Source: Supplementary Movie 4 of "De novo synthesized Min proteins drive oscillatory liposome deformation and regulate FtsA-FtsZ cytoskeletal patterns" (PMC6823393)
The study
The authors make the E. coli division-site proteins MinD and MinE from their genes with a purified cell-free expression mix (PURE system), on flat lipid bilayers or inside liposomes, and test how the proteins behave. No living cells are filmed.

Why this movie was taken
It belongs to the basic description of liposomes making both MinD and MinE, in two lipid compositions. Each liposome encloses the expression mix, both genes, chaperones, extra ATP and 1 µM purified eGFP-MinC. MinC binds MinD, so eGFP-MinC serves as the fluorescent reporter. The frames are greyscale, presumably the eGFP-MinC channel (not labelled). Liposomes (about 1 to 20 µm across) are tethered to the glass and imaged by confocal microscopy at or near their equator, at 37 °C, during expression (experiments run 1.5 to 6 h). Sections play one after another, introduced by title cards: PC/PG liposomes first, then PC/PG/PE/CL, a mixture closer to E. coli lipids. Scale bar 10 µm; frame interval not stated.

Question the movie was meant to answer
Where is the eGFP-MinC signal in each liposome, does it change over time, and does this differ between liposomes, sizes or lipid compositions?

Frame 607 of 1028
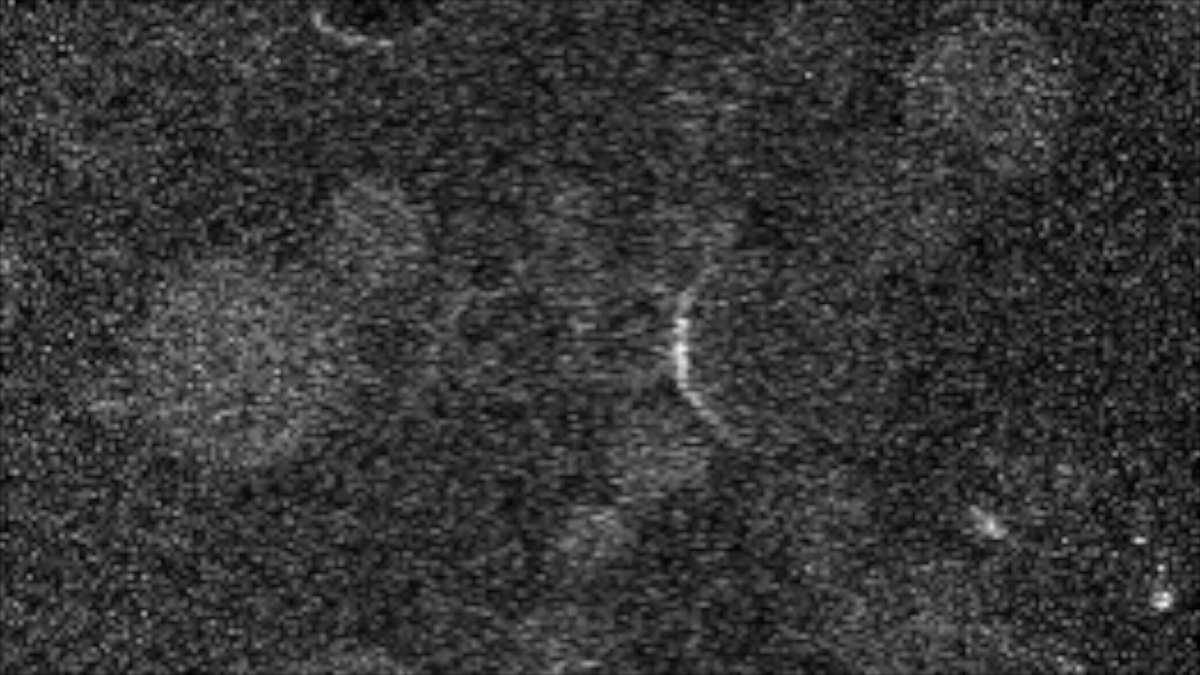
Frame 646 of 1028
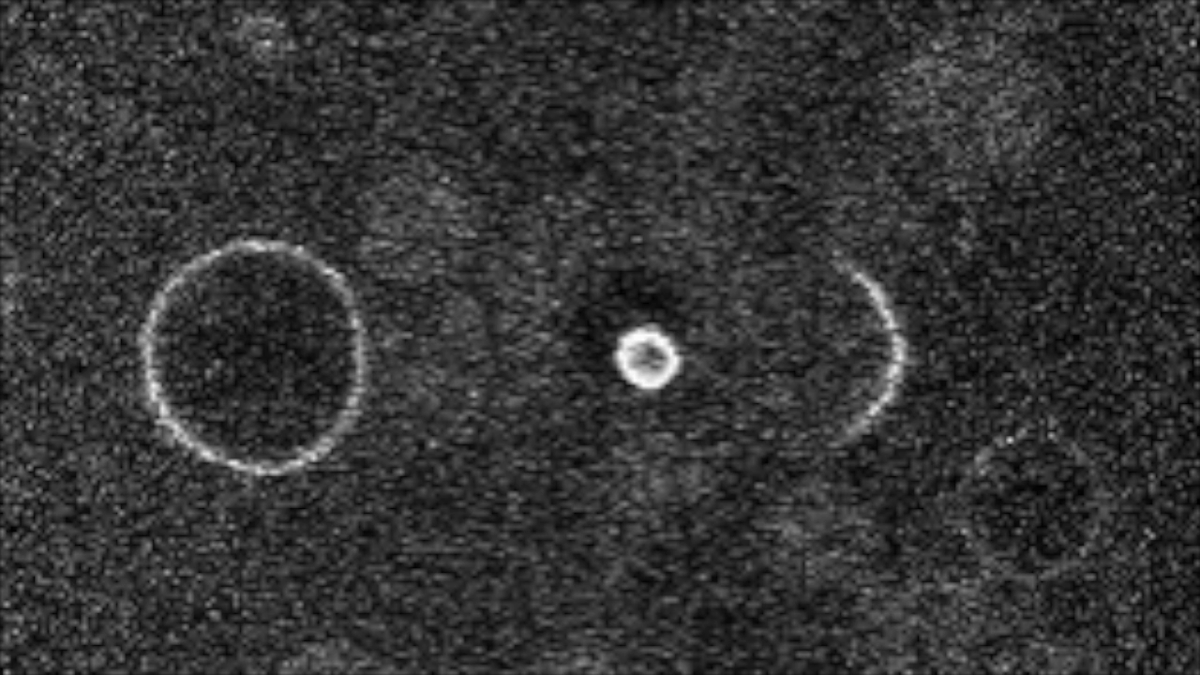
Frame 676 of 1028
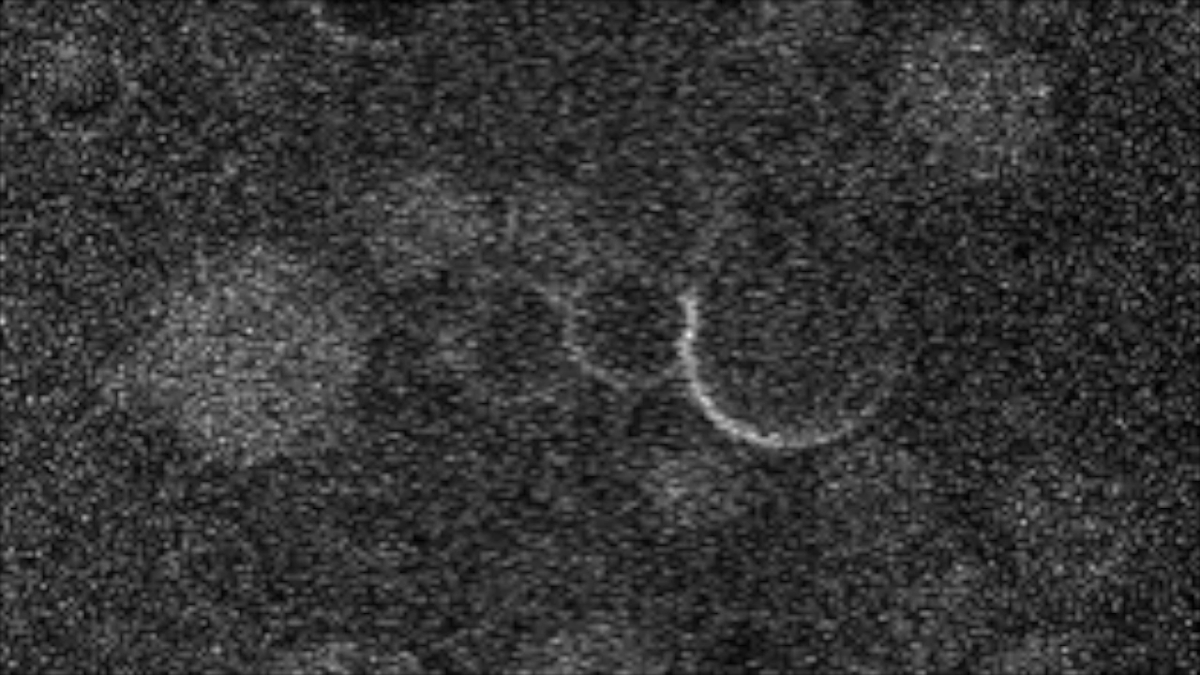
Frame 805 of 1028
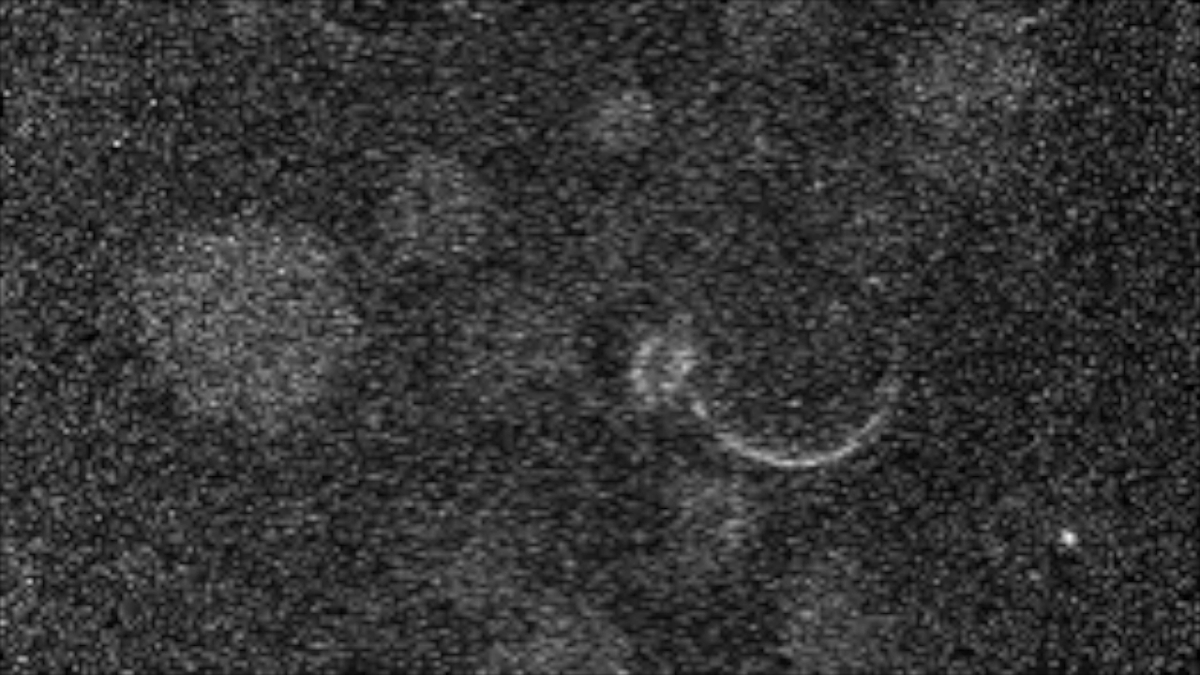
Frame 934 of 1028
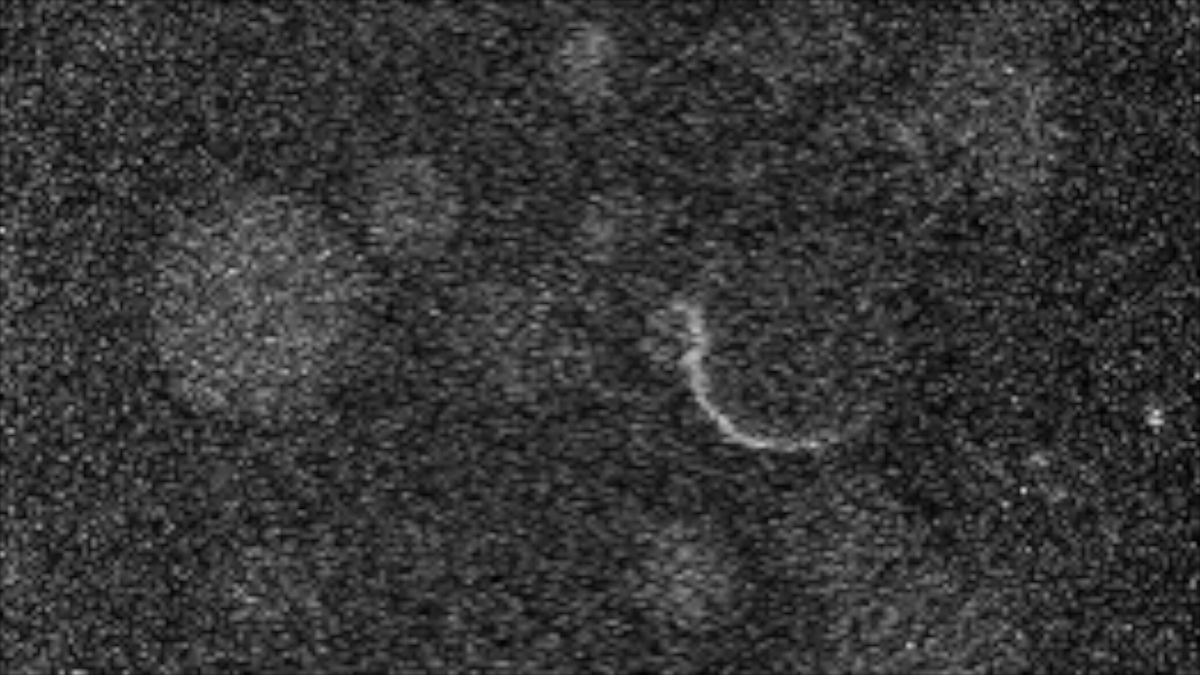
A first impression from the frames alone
MinD pool appears to switch between a wide outer membrane and a very bright compact inner or budded membrane. Seen: a bright compact ring lies in an area darker than the surroundings at 644, 702 and 819. A wide faint ring around a dark lumen is there at 673, 676 and 848, and at 907 a wide faint ring and a bright body at its edge appear together. Recurrence makes a passing particle unlikely. Inference: two membranes share one protein pool and occupy it in turn; the small one looks brighter because the same pool sits on less area. This would be a two-compartment Min oscillation, different from whole-rim or pole-to-pole modes. Reversible collapse of a single vesicle remains possible.

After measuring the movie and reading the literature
Min proteins alternate between apparently nested liposome membranes
In one liposome that appears to hold a smaller vesicle, the Min reporter brightly lit the small body six times and a weak wide outer ring showed each time the body faded, as if two membranes drew in turn on one protein supply, although the shared supply itself was not tested.

What could not be tested comes first: this movie has no membrane dye and one plane, so that the two membranes are nested, and that they share one protein pool, is inferred. The alternation is seen.

Min proteins cycle between membrane and solution. In one small PC/PG/PE/CL liposome beside the arc-bearing one, a compact body lights for 6-8 raw images in six cycles about 12 images apart, and starts a seventh. One late image is a copy and was not counted. A wide faint ring passes the empty-field level as the body fades in 6 of 6 cycles. It is above that level in 23 of 25 body-off images against 27 of 59 body-on, or 7 of 25 with a strong body; r=-0.42, lower than any shifted control. The ring also precedes the body, so it fills the gap between bodies.

The dark disc keeps the ring's radius while the body is lit, so one vesicle is not collapsing. In 12 images from three cycles the body's centre lies 32-41 px from the disc centre, within a 60 px rim, which favours an inner vesicle over a bud; overlap in depth stays possible. The lumen is darkest with the body on, strongly in cycles 1-3 and weakly later. A one-plane estimate gives body 2.2e7 against ring plus lumen 2.4e7, too rough to test conservation.

Two of five other movies hold a similar liposome, each chosen by eye and without a null. In Movie 6 two concentric rings are plain: inner rises 66 to 221 while outer falls 119 to 64, then they exchange (r=-0.53). Only 1 of 3 inner episodes is a full exchange; in the other two the outer overlaps and peaks later. In Movie 5 a lower vesicle and the outer rim alternate intermittently (r=-0.65), with ordinary whole-rim pulses too. One PC/PG liposome goes the other way: spots and rim in phase (r=0.72). Single-gene controls show no alternation by eye.

In the text, Figs 3 and 4, and keyword searches of supplement and reviews, only membrane-lumen or along-rim modes appear. Figs 5, 6 and Supplementary Figs 8, 9 were not viewed. Antiphase and in-phase Min coupling between two flat membranes is known (PMC8175580); the nested-vesicle case is what remains. A dye with z-stacks, and bleaching the inner body before the next ring, would decide it.

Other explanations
1. One vesicle collapsing and swelling (about 3%): the disc keeps its radius while the body is lit, and body and ring coexist at 905.
2. Outward bud, or a separate vesicle overlapping in depth (about 10%): body centre 32-41 px inside a 60 px rim and DNase outside speak against it; the outer edge at 62-69 px and the lack of z-data leave it open. Cycles 3, 5 and 6 were not measured for position.
3. Two independent oscillators out of step (about 10%): lumen emptying with the body speaks against it, but depletion is weak in cycles 4-6. Not tested directly.
4. Focus or z motion (about 2%): timing is periodic and the large liposome at left pulses at its own lag of about 9 images.
5. Ordinary pulsing with inner lipid lit together with the rim: holds for the PC/PG liposome (spot-rim r=0.72 at lags 0 and +1), not for this one.

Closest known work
Nearest, opened by keyword: PMC8175580, theory and experiment on MinDE between two flat facing membranes. Above a critical bulk height (about 5 um in the model) a membrane-to-membrane mode gives antiphase; low height gives in-phase and large height gives decoupling. Same: two membranes exchanging Min proteins through a shared bulk, with in-phase or antiphase coupling. Left as new: a small closed vesicle inside a liposome, unequal areas, gene-expressed proteins.
PMC6823393 (source, opened): only membrane-lumen or along-rim modes described in what was read.
PMC7986748 (opened by keyword): Min-driven deformation of flat vesicle stacks; no alternation between inner and outer membranes in the passages returned.
PMC9569390 (opened by keyword): no match for nested, inner vesicle or multilamellar.
PMC11607352, PMC9262947, PMC7842281: abstracts only.
The earlier giant-liposome study cited by the source (its ref. 21) was not found and is unchecked; it may show the same thing.

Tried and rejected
First body measure (all bright pixels in the disc) was contaminated by the central arc and classed all 84 images as 'on'; replaced by the peak within 46 px, which the arc still contaminates in part. Free ring-centre fit wandered when no ring was present; replaced by interpolated centres with a null from empty positions. Rejected: strict two-state switch (lumen also changes); collapse of one vesicle; 'inner membranes are always antiphase' (and 2 of 3 Movie 6 episodes); fixed inner-first order. Not settled: whether the Movie 5 liposome is the Fig. 3c pole-to-pole example, so no claim is made that 'pole-to-pole' was misnamed. No period in seconds, as the frame interval is not given. Not run: null for the Movie 5 and 6 correlations, census of nested liposomes.

